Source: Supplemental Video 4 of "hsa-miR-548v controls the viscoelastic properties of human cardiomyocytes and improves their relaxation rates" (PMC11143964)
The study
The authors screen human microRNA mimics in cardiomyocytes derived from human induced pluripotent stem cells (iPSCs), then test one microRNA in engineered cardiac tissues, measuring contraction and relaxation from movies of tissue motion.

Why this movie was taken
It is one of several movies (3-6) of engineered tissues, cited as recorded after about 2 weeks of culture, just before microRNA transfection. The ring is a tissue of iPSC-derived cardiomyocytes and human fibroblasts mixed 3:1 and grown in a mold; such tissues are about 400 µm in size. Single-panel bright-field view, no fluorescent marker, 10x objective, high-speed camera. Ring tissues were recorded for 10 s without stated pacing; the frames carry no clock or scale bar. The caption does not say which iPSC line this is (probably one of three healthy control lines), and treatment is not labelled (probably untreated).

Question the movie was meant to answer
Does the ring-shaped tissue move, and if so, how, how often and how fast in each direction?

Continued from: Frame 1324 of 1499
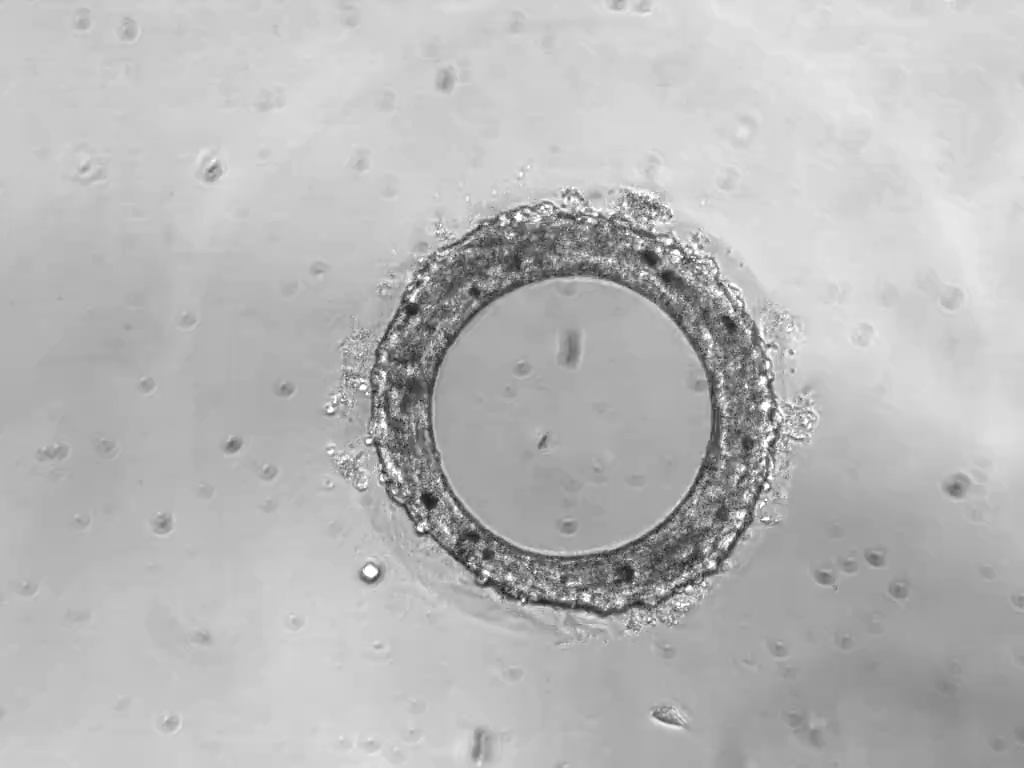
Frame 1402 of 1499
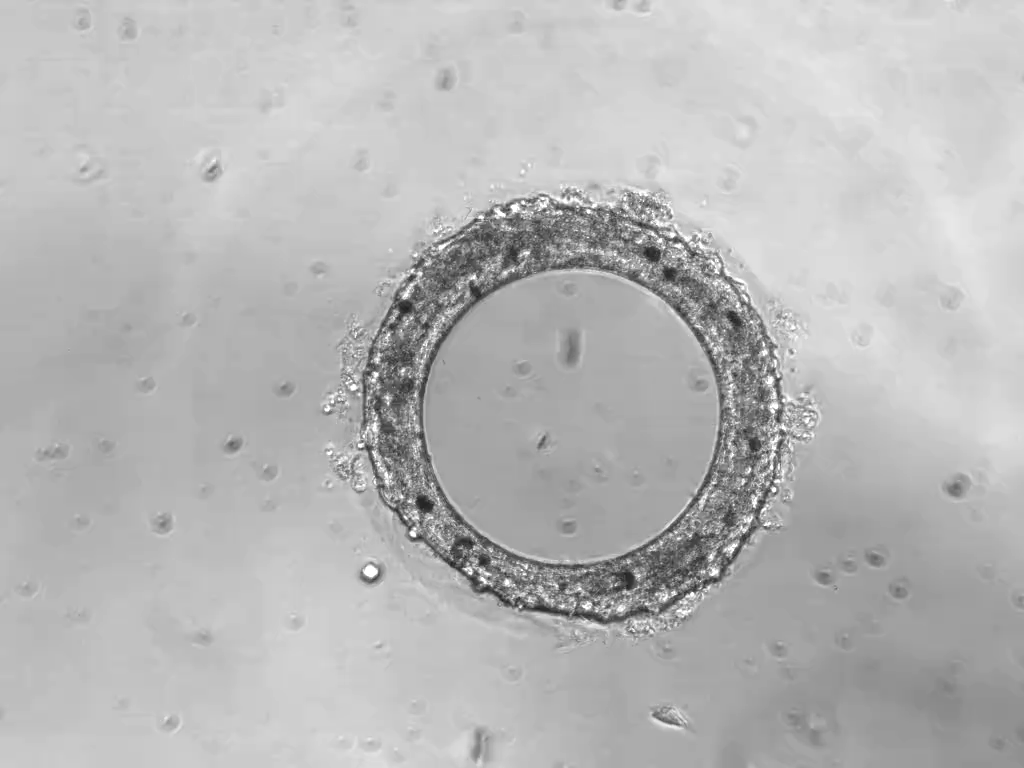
The ring completes its twelfth beat and returns to diastole. The cardiomyocytes were still building force at frame 1324: the opening goes from about 6% to 17% narrower by frame 1337, is back to about 9% by frame 1350, and reaches rest size by frame 1363. All sides again release together, and peak shortening has not weakened, so calcium stores and energy supply are probably holding up.

Half of the return is complete about 15 frames after the narrowest point, roughly 0.10 s if the recording spans 10 s. This is the kind of interval a faster or slower relaxation would alter, but tissue motion cannot separate repolarization, SERCA uptake, cross-bridge detachment and elastic recoil.

The half-height width is about 26 frames, within a frame of the earlier beats, favouring a slightly delayed trigger over a slower upstroke. The ring then stays still through frame 1402, without an aftercontraction; a cycle of about 121 frames puts the thirteenth beat near frame 1440.

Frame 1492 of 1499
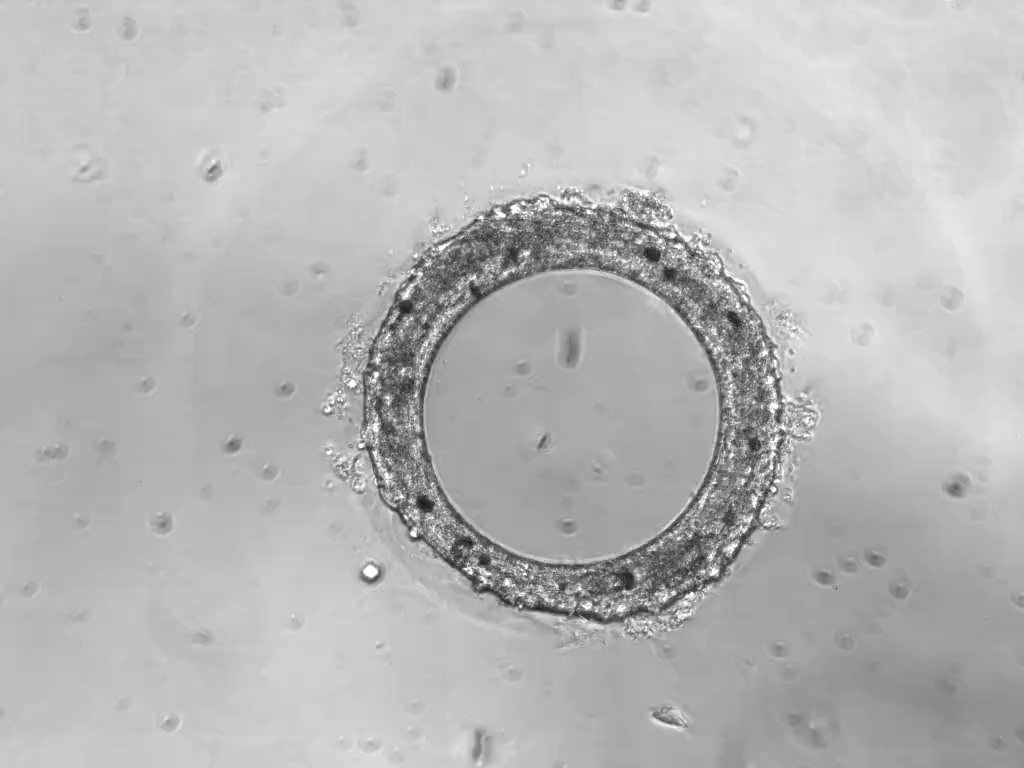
The ring fires and completes its thirteenth beat, close to the predicted time. It is still relaxed at frame 1432. By frame 1447 the cardiomyocytes have narrowed the opening by 7-8%, and they are still building force, because it reaches about 16% by frame 1462. It regains roughly three-quarters of its lost diameter by frame 1477 and rest size by frame 1492, evenly on all sides.

The upstroke reaches slightly more shortening than at frame 1324, 123 frames earlier, so this cycle was probably 121-122 frames, supporting the small sustained slowing. All twelve intervals average 117-119 frames, or 76-77 beats per minute if the recording spans 10 s.

Peak shortening of about one-sixth is the same in the last beat as in the first. Pacemaking, conduction, calcium cycling and energy supply therefore probably stay stable throughout, giving a regular baseline. The next beat would be due after the recording ends.

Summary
The ring is a coupled band of human iPSC-derived cardiomyocytes and fibroblasts that beats thirteen times, about 76 beats per minute if 1499 frames span 10 s. No pacing is stated, and the slowly lengthening cycle argues against a fixed-rate stimulus, so the beats are probably spontaneous. An action potential probably spreads through gap junctions and triggers calcium release, and myosin then shortens the band. In every beat, from the first (onset near frame 25) to the last (peak near frame 1456), the opening loses about 17% of its diameter while the wall thickens and its middle shortens by about a tenth. Shortening takes about 13 frames (0.09 s). Return takes about 30 frames (0.2 s), with a slow start, a fast phase and a slow tail, as expected if calcium clearance, cross-bridge detachment and elastic recoil lag behind activation. The ring rests for most of each cycle, without detectable aftercontractions, and ends at its starting size (frame 1492). Calcium cycling and energy supply are therefore probably stable, though neither was measured. The ring probably squeezes a soft, transparent pillar: a fleck inside the opening is carried inward and back with every beat, and a closely similar published assay uses a hydrogel pillar (PMC11001295).

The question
Yes, the ring moves: it narrows almost evenly around its circumference, then re-expands, thirteen times. Frames 1, 379, 844 and 1162 show rest, near-peak shortening, an upstroke and full return. Onsets average 118 frames apart. Inward motion is faster: the middle four-fifths of shortening takes about 8 frames, against 17 for the same part of the return. Peak speeds are about 2.2–2.6% of resting diameter per frame inward and 1.0–1.1% outward (roughly 3.2–3.9 and 1.5–1.7 diameters per second on the 10 s assumption). The movie answers clearly whether and how the ring moves, the number of beats and which direction is faster. Absolute speeds and rate are only partly answered, without a scale bar or clock. It cannot show a microRNA effect.

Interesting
1. Cycles lengthen from about 116 frames over the first six intervals to 118, 120 and finally 122, while peak shortening stays at 17% and the twitch widens only from 25.0 to 25.8 frames at half height. Pacemaking cells may reach threshold later, perhaps through cooling or light exposure. I am confident of the lengthening, but not of its cause. Longer, temperature-controlled recordings with voltage dye and varied light would test it.

2. The ring is pushed back open after every beat. A compressed pillar probably supplies part of the restoring force, with titin, matrix and fibroblasts in the wall, so relaxation speed could reflect these springs as well as calcium removal. The motion is clear; the pillar is inferred from the moving fleck and the published design, and its share is a guess. Varying pillar stiffness or fibroblast fraction while imaging calcium would help separate these.

3. Outer clusters and a faint film barely follow the shortening wall (frame 379). The clusters may be dead cells; the film may be flat fibroblasts and matrix on the base, since similar rings have a basal fibroblast layer on the glass (PMC11001295). I am confident of the weak mechanical coupling, but not of their identity. Viability dye with troponin, vimentin and collagen staining would identify them.

